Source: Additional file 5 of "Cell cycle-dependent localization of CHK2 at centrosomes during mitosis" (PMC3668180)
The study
The authors ask where the checkpoint kinase CHK2 is located in human cells through the cell cycle, in particular whether any of it is at centrosomes. Because antibody staining may be non-specific, they made U2OS human osteosarcoma lines carrying doxycycline-inducible tagged proteins, such as GFP-CHK2, and compared them with controls.

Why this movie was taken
It is the control for the live GFP-CHK2 movie. The cells express GFP alone, not fused to CHK2. GFP was induced with doxycycline for 48 h, and cells were synchronized with a single 24 h thymidine block, then released and filmed as they went through late G2 and mitosis. One greyscale panel shows GFP fluorescence (brighter means more GFP); there is no separate DNA or centrosome marker. Widefield Zeiss microscope, 20x/0.8 objective, 37°C. Frame interval is 2 min by the movie legend, 2.5 min by the Methods; no clock or scale bar seen in the first and last frames.

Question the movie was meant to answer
How is GFP alone distributed in a living cell as it goes through mitosis, and does that distribution change over time?

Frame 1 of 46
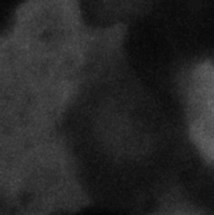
These are U2OS cells making GFP alone, the control for whether CHK2 itself takes GFP-CHK2 to centrosomes. CHK2 is best known as a kinase that ATM activates after DNA breaks. Centrosomes organise microtubules and, in mitosis, form the spindle poles. Free GFP, at about 27 kDa, is small enough to diffuse through nuclear pores and has no known centrosomal partner. It should therefore fill nucleus and cytoplasm and report mainly accessible volume and cell thickness. When the nuclear envelope breaks down and the cell rounds up, it should mix throughout the cell and look brighter as the cell thickens, without collecting at the poles. Spots like those of GFP-CHK2 would undermine that fusion's localization.

At the start, the cells carry very different amounts of GFP, probably from uneven induction plus differences in thickness. The flat, spread cells on one side hold a moderate, diffuse signal, with a few darker patches that may be nucleoli or other regions that exclude GFP. The neighbour across the gap is brighter, while the central cell is barely above background, with a slightly brighter middle that could be its nucleus or simply its thickest part. I see no convincing paired spots and no clear mitotic figure. The central cell is plausibly in interphase, perhaps late G2, but without a DNA marker its stage is unconfirmed.

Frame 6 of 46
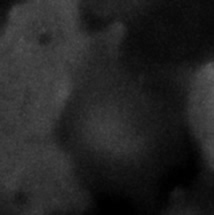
The central cell is probably starting to round up for mitosis, gathering its thin margins into a thicker body. Over these five intervals (10 to 12.5 min) its middle brightens by nearly half, mostly by the last frame, while the faint edges facing the lower gap and the bright neighbour give way to near-black background, first below and then toward that neighbour. In other cells, mitotic entry dismantles focal adhesions while RhoA-driven actomyosin tension and osmotic pressure round the cell (PMC7423972). That would stack the same GFP into a deeper column, so the brightening need not mean new GFP. The moderately bright cells beside it hold steady, which argues against a general rise in GFP or illumination.

The bright neighbour changes too: in the last interval its visible margin dims by about a fifth. It may be thinning as the central cell's margin withdraws, or the focus may have shifted, though the flat cells barely register it.

The central glow stays broad and soft-edged, with no paired spots, as expected for GFP without a centrosomal anchor. Whether the nuclear envelope is still intact cannot be told. The neighbours' dark patches persist, consistent with nucleoli or other GFP-excluding compartments.

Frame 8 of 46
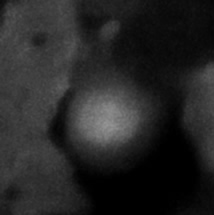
The central cell now rounds up decisively, which strengthens the reading of mitotic entry. It brightens slightly at first, then its middle more than doubles in signal within a single 2 to 2.5 min interval, as its faint skirt withdraws and near-black gaps open beside its neighbours. GFP synthesis and chromophore maturation are too slow for this jump, so existing GFP is probably being gathered into a deeper column as cortical actomyosin tightens and the margins detach. The flat neighbours stay nearly constant and the bright one dims slightly, so illumination did not rise, but a focus shift could exaggerate the size of the step.

The GFP forms one broad, smooth dome, brightest at the centre and fading outward, with no paired spots or spindle-shaped gap. The dim rim could be thinner cytoplasm or widefield blur around a thick cell. The glow therefore cannot show whether the nuclear envelope has broken down or which mitotic stage this is.

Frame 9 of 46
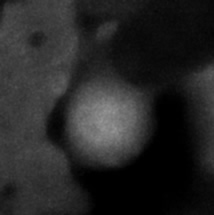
The central cell has nearly finished rounding, and its GFP now fills the body out to a clearer edge. Over this single interval the peak signal hardly changes, but the dim rim brightens and the narrow dome becomes a broader, flatter disc, while the faint skirt toward the bright neighbour and the lower gap gives way to dark background. The cortex is probably pulling in the last spread margins, so the periphery deepens faster than the centre.

Nuclear envelope breakdown could also contribute. If the earlier core was partly a GFP-rich nucleus, its contents would mix with the cytoplasm within seconds and erase the core-to-rim step. However, the centre does not clearly dim, so this remains a guess unless deepening offset the loss, and a focus shift could sharpen the edge.

The disc contains only fine grain, with no paired spots, so GFP alone still shows no sign of centrosomal enrichment.

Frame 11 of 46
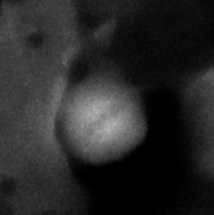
The central cell's chromosomes are probably gathering into a plate, placing it in prometaphase or early metaphase. A faint, slightly dimmer band appears across its middle in frame 10 and becomes clearer by frame 11, with a broad brighter lobe on each side. Compact chromatin leaves less room for soluble protein; in other U2OS cells, GFP fused to an inert protein is clearly excluded from condensed chromosomes (PMC2755469). An edge-on plate would make such a band, now better resolved as rounding ends. The contrast is weak because widefield light also collects GFP above and below it. Nuclear envelope breakdown has therefore probably occurred, though only a DNA marker could confirm this.

The lobes need no special cause: a dome-shaped cell is deepest in the middle, and a GFP-poor plate cutting through that middle leaves a bright shoulder on either side. Extra accessible volume in the half-spindles might add to them, but the lobes alone do not show it. They are broad and soft, lying beside the band rather than as compact spots at poles, so they do not suggest centrosomal binding.

The flat neighbour advances into the space left by rounding, with a brighter, possibly thickened margin.

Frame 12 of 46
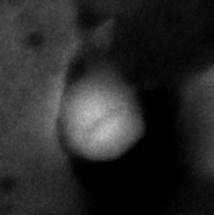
The central cell's chromosomes are probably tightening into a metaphase plate. The dim band persists between the same two lobes at nearly the same angle, but is now straighter and sharper, as expected when kinetochore-microtubule forces bring scattered chromosomes to the equator. A third consecutive frame with the band makes chance grain an unlikely cause and strengthens the plate reading, though full alignment cannot be judged without a DNA marker and a small focus shift could add sharpness.

The cell body also draws in slightly on its free sides and brightens modestly across most of its width. That fits the last of rounding deepening the cell around the same GFP, rather than new synthesis.

The lobes remain broad and flank the plate, grading smoothly into the surrounding cytoplasm. No compact pair of spots appears farther out where spindle poles would lie, so GFP alone is still reporting accessible volume, not centrosomes.

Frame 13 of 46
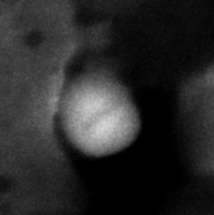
The central cell still appears to hold its chromosomes in one plate while it finishes rounding. The dim band stays single, at nearly the same angle, so there is no sign of anaphase. Because it holds its angle, the spindle, presumably lying across it, has probably not rotated much. The flanking lobes brighten, especially the one farther from the flat neighbour, and that lobe is elongated along the band. A dome of cytoplasm split by the plate would give this shape; a half-spindle rich in soluble protein could add to it, but nothing here resembles a pole-focused GFP signal.

The cell's angular free side becomes smoother, its dim upper shoulder draws in, and its body brightens again. Rounding was therefore not quite complete in frame 12, and a deeper cell remains the simplest explanation for the gain. The flat cells do not brighten comparably, although their dark patches soften, so a focus change may contribute. The small shift of the cell is shared by its neighbours and is not migration.

GFP alone still forms no paired polar spots.

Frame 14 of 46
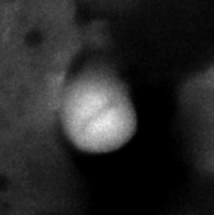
The central cell probably still has its chromosomes in one metaphase plate seen nearly edge-on. The dim band is marginally narrower but no deeper in contrast than before, and stays single and at the same angle. Balanced pulling on sister kinetochores would hold the plate this way. There is no second band or widening gap to suggest that sister chromatids have separated.

Both lobes brighten by about a tenth, and the cell narrows slightly across its width, so its cortex is probably still drawing the same GFP into a deeper body. Over the same interval the flat neighbour dims by about a tenth, so a focus shift away from the substrate could also favour the taller cell. The lobes remain brightest right beside the plate and fade toward the presumed poles, the reverse of what centrosomal enrichment would give.

The flat neighbour's bright margin softens and the dark slit beside the mitotic cell partly fills, perhaps because its thick edge is flattening as it spreads into the gap.

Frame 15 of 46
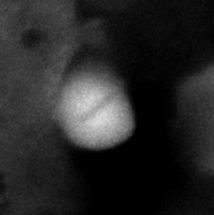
The central cell probably remains in metaphase, its chromosomes forming one plate of unchanged length and angle. The dim band deepens slightly against its flanks, as expected if the plate is a little more compact or more nearly edge-on, though a small focus change could do the same. It stays single and does not widen, so sister chromatids show no sign of separating. In other cells, this hold lasts until every kinetochore is attached and the spindle checkpoint lets APC/C act.

The lobes stop brightening and dim slightly, and the flat neighbour dims as well, so the gain from rounding has probably levelled off while a small focus shift or bleaching accounts for the dip. The free side is still slightly angular, so the cell is not a perfect sphere.

GFP still fades from the plate toward the presumed poles, without paired spots.

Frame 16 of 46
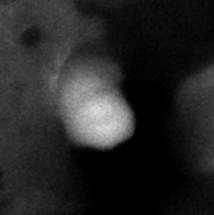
The central cell has entered anaphase, its sister chromatids probably now in two separating sets. The single dim band that held its place since frame 11 is replaced within one interval by two fainter, roughly parallel bands on either side of where the plate lay: a distinct one in the half farther from the flat neighbour and a shallower one in the other half. At the same time the cell lengthens across the old plate. When APC/C triggers cohesin cleavage, sister chromatids move apart, and each smaller chromatin mass should exclude GFP more weakly than the whole plate did. A DNA marker would be needed for certainty.

A notch appears on the free side, below a dim new bulge. It lies closer to the upper band than to the midline between the bands, so it may mark the base of a bleb from a relaxed polar cortex, common in anaphase, rather than the furrow itself. The half next to the flat neighbour dims while the other stays bright, probably reflecting unequal depth or focus rather than GFP sorting.

GFP remains diffuse, without paired polar spots.

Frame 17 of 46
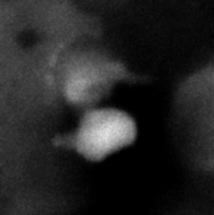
The central cell has divided its cytoplasm almost completely, which confirms the anaphase reading. The furrow cuts in from both sides within one interval, along a line that falls between the two chromatid bands of frame 16, leaving two bodies with a faint bridge of signal between them. A RhoA-driven actomyosin ring presumably closed around the spindle midzone. Full ingression in 2 to 2.5 min would be quick for human cells; ingression probably began around frame 16, and the dark gap may overstate closure, because thin cytoplasm near the bridge is dim. The neighbours change little more than in other intervals, which argues against a long gap in filming. Blur hides whether the faint link is an intercellular bridge; abscission normally comes much later.

The bulge above the earlier notch now looks like part of the upper daughter rather than just a bleb. That daughter is dimmer, probably because it is flatter or out of focus, since soluble GFP should be shared at similar concentration. Its brighter lobe is broad and single, more like a thick region than a centrosome. Each daughter also extends a dim projection sideways, perhaps a bleb or the start of respreading.

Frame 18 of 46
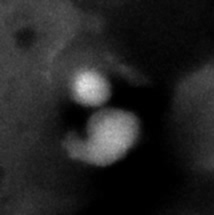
The two daughters are probably still in the unstable, blebbing phase of cytokinesis rather than respreading. The upper one pulls its broad, dim body into a compact, bright sphere within one interval, while the lower one dims and swells its thin side projection into a thick, curved lobe. In other cells, polar cortical contraction squeezes cytoplasm into blebs, which actomyosin later retracts.

The upper daughter's peak signal rises by almost half while its summed signal stays nearly the same, so its GFP has been gathered rather than gained, as a thickening cell would do. The lower daughter's summed signal does not rise, so there is no sign that cytoplasm passed into it from its sister. This supports the earlier view that the upper daughter was dim from shape or focus, not GFP loss. A faint strip left beside it may be retracting margin or a neighbour's edge.

The furrow is now narrow, but abscission is unresolved. GFP stays diffuse; a tiny bright speck in the upper daughter is no larger than the grain, so it is not evidence of a centrosome.

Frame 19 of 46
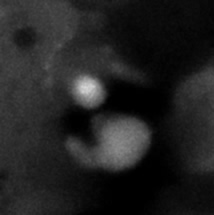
The daughters are still reshaping unevenly and moving slightly apart, which fits an unstable cortex late in cytokinesis better than orderly respreading. The lower daughter broadens and dims as its body shifts away from its sister, so its cytoplasm probably lies in a shallower layer. Its side lobe persists but narrows into a curved arm, as if actomyosin were drawing cytoplasm back or the arm were still attached to the substrate. A dim shoulder remains on the side facing the sister, perhaps thin cytoplasm near the bridge, which itself is not resolved.

The upper sphere shrinks and dims slightly. Summed signal falls by about a fifth in both daughters, which a change of depth alone should not cause, so focus probably contributes to the dimming of each. The sphere is much smaller than the sister, and the faint sheet and strip beyond it persist. I would therefore soften the frame 18 reading: the sphere may be only the thick part of that daughter, although the sheet could belong to a neighbour.

The sphere's bright centre is broad, and the earlier speck is gone, leaving no centrosome-like GFP spot.

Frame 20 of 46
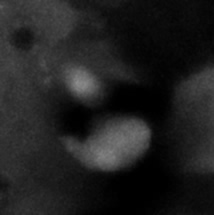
The daughters are probably moving from blebbing toward respreading. In the lower one, the body lengthens toward its side arm and the arm's base fills with GFP-bearing cytoplasm, while the tip stays extended and tapers. A bleb being pulled back should shorten, so I now favour an attached protrusion over the retraction suggested at frame 19. As polar cortical tension falls after division, Rac-driven actin and new adhesions typically let daughters flatten this way.

The upper daughter's compact body shifts farther from its sister, loses about a third of its peak signal and develops a softer edge. Flattening into the faint sheet around it would spread the same GFP thinner, but its summed signal drops as well and the nearby strip and the flat neighbour's margin also blur, so defocus probably contributes. The gap is dark, and no bridge is resolved.

The lower daughter's brighter patch, near the arm's base, is broad and newly placed. It looks like locally deeper cytoplasm, not GFP on a centrosome.

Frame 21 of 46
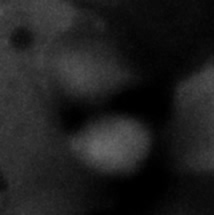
The upper daughter is probably flattening and respreading. Its compact bright body gives way within one interval to a broad, dim wedge that tapers toward the bright neighbour, while the faint sheet around it gains signal. Soluble GFP redistributed from a tall column into a shallower layer would look like this, and it supports the view that the sheet belongs to this daughter. The change is large for 2 to 2.5 min, so defocus of a cell still standing above its flat neighbours may exaggerate it; those neighbours change much less.

The lower daughter does not spread in the same way. Its side arm shortens to a blunt corner as the notch beside it fills, leaving a smoother oval that is somewhat dimmer and softer-edged. That weakens my frame 20 reading of an attached protrusion: a bleb or lobe drawn back by cortical actomyosin now fits better.

No bridge is resolved between the daughters, so abscission remains open. Both hold broad, graded GFP without centrosome-like spots, and no nucleus can be distinguished.

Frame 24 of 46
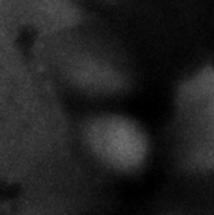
The two daughters keep diverging in shape: the upper one stays low and drawn out, as a flattening cell would, while the lower one is still compact and has not begun lasting respreading. The upper daughter loses only about a tenth of its peak signal, ending somewhat brighter than its flat neighbours, and becomes a soft, oblique band whose outline barely grows, so flattening has slowed and defocus may still contribute. The lower daughter finishes losing its blunt corner and becomes a smaller, tilted oval, brightest on the side away from the flat neighbour. This supports cortical actomyosin drawing the lobe back in; a brief dimming on the way is no larger than the earlier flicker.

The flat neighbour's margin edges into the vacated pocket, so it is probably spreading into free substrate. Its upper dark patch changes shape within minutes, and its signal is now only about a third of that around it, compared with about two-thirds at the start, so a vacuole or a gap between cells now seems likelier than a nucleolus.

Neither daughter shows a resolved bridge, a distinct nucleus or centrosome-like GFP spots.

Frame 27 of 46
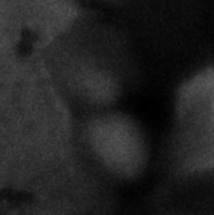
The lower daughter is probably starting to flatten, following its sister. It first tightens and brightens slightly, then loses about a third of its peak signal over the next two intervals as its body lengthens into a softer-edged oval. Soluble GFP spread through a shallower cell would look like this. However, the flat neighbour's margin and dark patches sharpen at the same time, so the focal plane may have moved toward the substrate, dimming the taller daughters.

The upper daughter seems further along. Its oblique band shrinks to a short, dim patch inside a faint, broad sheet, much like its mother's brighter middle and thin skirt before rounding. The patch may be the thickest region, perhaps over a re-forming nucleus, but no nuclear boundary is visible.

The dark gap between the daughters narrows and partly fills, perhaps as thin margins spread back toward each other, although blur could do this too. No bridge is resolved, and GFP still forms no centrosome-like spots.

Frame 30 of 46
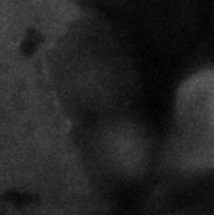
Both daughters are probably flattening back onto the substrate, the upper one first. Its bright patch fades mostly in the first interval, leaving a broad, nearly even sheet beside the flat neighbour. The lower daughter holds its brightness at first, becoming rounder, then dims with a softer outline, most sharply in the last interval, to a faint halo around a slightly brighter middle. As cortical tension relaxes and adhesions re-form, the same GFP would occupy a shallower layer; the neighbours stay nearly constant, arguing against bleaching or loss of illumination.

The flat neighbour's edge sharpens as the lower daughter fades, so focus probably moved toward the substrate and exaggerates the last step. Still, faint signal now fills much of the gap between daughters, supporting real spreading of thin margins. Whether they remain bridged is unclear.

The lower daughter's brighter middle may be its thickest region or a re-forming nucleus, but is too broad for a centrosome. Small bright points on the flat neighbour's margin are more likely edge ruffles. GFP alone still shows no centrosomal enrichment.

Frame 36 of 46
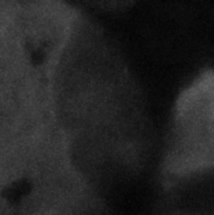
The lower daughter has now flattened like its sister, so both are probably respread interphase-like cells in early G1. Its bright middle fades over the first two or three intervals and then stays low, with only a weak, broad patch remaining. A lasting loss, while the flat neighbours stay nearly constant, fits cytoplasm settling into a shallow layer as adhesions re-form better than a passing focus shift, though focus may have sharpened the drop.

The daughters' thin margins meet as the gap between them fills, leaving one dim sheet in which neither a boundary nor a bridge can be resolved. Their GFP levels now differ by only about a fifth, with the lower one slightly dimmer, which is compatible with roughly equal sharing at division and supports the view that their earlier brightness differences came from shape and focus. Nuclei have probably re-formed, but GFP that enters them freely would barely outline them.

The flat neighbour's upper dark patch breaks into smaller lobes, more like a remodelling vacuole or closing gap than a nucleolus. GFP alone still forms no persistent centrosome-like spots.

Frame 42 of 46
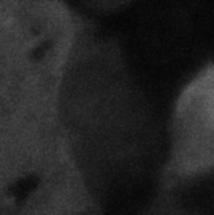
The daughters stay flat and dim, which strengthens the reading that they have respread, probably as early G1 cells. Their signal does not recover over these six intervals (12 to 15 min), so a passing focus shift cannot explain the earlier loss. The lower daughter's weak central patch almost disappears, leaving an even layer, as expected if its cytoplasm keeps levelling and GFP fills any re-formed nucleus and cytoplasm alike.

The bright neighbour, by contrast, brightens by nearly a fifth and is back near its starting level, although it shows no sign of dividing. Its visible margin is probably thickening again, which shows that shape or focus can change GFP brightness without mitosis.

The cusp where the flat neighbour pressed between the daughters smooths mostly around frame 38, leaving a shallow kink. The cells are probably adjusting their thin margins along the shared border, but overlap or blur hides which one moves. No boundary or bridge is resolved between the daughters, so abscission remains open.

The flat neighbour's upper dark patch separates into a small spot and an elongated lobe, again favouring a remodelling vacuole or gap. GFP alone still forms no centrosome-like spots.

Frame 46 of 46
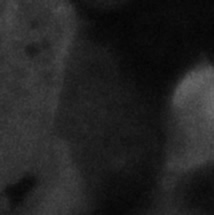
The daughters remain flat and dim, consistent with settled early G1 cells. GFP still fills them as one even sheet, with the two sides now nearly equal and no resolved nuclei, boundary or bridge, so abscission remains unproven. Most remodelling is now in their neighbours. The bright cell pushes its oblique upper margin outward over the last two or three frames, turning it into a rounded cap, while its lower margin barely moves. Its peak signal does not rise, so this looks like local spreading or ruffling rather than a margin drawn inward, and needs no GFP synthesis. The flat cell's upper border straightens, while the kink farther along sharpens again into a small step, so this shared edge is still shifting.

Across this division, GFP changed mainly with cell depth, focus and chromosome exclusion, and never formed lasting paired polar spots. In the companion movie, the GFP-CHK2 cell shows a pair flanking its plate at the same apparent scale, so spots of that strength should have been visible here. The control thus argues that GFP alone does not produce centrosomal foci. However, it follows one dim cell by 20x widefield imaging without a centrosome marker, so weaker enrichment could be missed.

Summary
Free GFP has no known anchor, so it reports how much accessible volume lies along the light path. The central U2OS cell starts flat and dim. By frames 6–9 (10–20 min, spanning both stated intervals) it rounds up, probably through cortical actomyosin tension and loosened adhesion, and its existing GFP brightens as the cell deepens. From frame 10 (18–22.5 min) a dim band crosses the cell and holds its angle through frame 15 (28–35 min), most likely chromosomes excluding GFP from a metaphase plate. In frame 16 (30–37.5 min) the band is replaced by two fainter ones as the cell lengthens, probably separating chromatid sets, and frame 17 (32–40 min) shows two bodies, so anaphase and cytokinesis follow quickly. The daughters bulge and reshape, then flatten at different times: the upper mainly in frames 20–30 (38–72.5 min), the lower by about frame 36 (70–87.5 min). At the end (90–112.5 min) they form one dim sheet, probably early G1. Nuclear envelope breakdown and abscission were not resolved.

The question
GFP alone stays diffuse in this cell throughout mitosis, without lasting paired spots at the presumed spindle poles. Its distribution does change: it brightens as the cell rounds (mainly frames 6–9, continuing to 14), is reduced at the presumed plate (frames 10–15) and more weakly at two presumed chromatid sets (frame 16), fades toward the presumed poles, and evens out as the daughters flatten (frames 30–46). These changes fit cell depth and chromosome exclusion, not centrosomal binding. Depth is not the whole cause: the cell's summed signal also rises by about half in frames 7–14 and is back by about frame 20, which gathering the same GFP should not do, so focus or display contrast exaggerates the swing. The GFP-CHK2 movie shows a similar rise and fall during mitosis.

That companion movie also calibrates the negative result. Its one cell shows a pair of spots flanking the plate (clearest in frames 8–10), each about 16% above its surroundings in frame 10. Spots of that strength would have stood above the grain in five of the six plate-stage frames here. The movie therefore answers the question clearly for gross distribution and fairly well for spots as strong as those. It follows one dim cell, in widefield at 20x, without a centrosome marker, so weaker enrichment could be missed, especially in interphase.

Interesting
First, GFP is brightest in two broad lobes beside the plate (frames 11–15). Much of this is expected from a dome-shaped cell cut by a GFP-poor plate, and the GFP-CHK2 cell shows the same lobes, so they are not evidence of CHK2 on the spindle. Half-spindles that exclude membranous organelles might add to them. I am fairly sure of the pattern, unsure of any spindle contribution. Confocal imaging with DNA, tubulin and ER markers would test it.

Second, the daughters reshape and respread unequally (frames 17–36), perhaps because adhesion, neighbour contact or cortical tension differs. I am fairly sure they differ, but focus could exaggerate it. Z-stacks with membrane and adhesion markers, on isolated cells or adhesive micropatterns, would separate these causes.

Third, the neighbours respond or change too. The flat one advances beside the rounding cell (frame 11) and again between the daughters (frame 24), perhaps sensing free substrate or lost contact. The bright one's visible margin loses about 40% of its signal in frames 5–9 and regains it by about frame 41 without dividing in view. Confidence in a biological response is low to moderate, since edges blur and overlap and focus may drift. Many mitotic and interphase borders could be compared using differently labelled cells, with and without Rac inhibition.

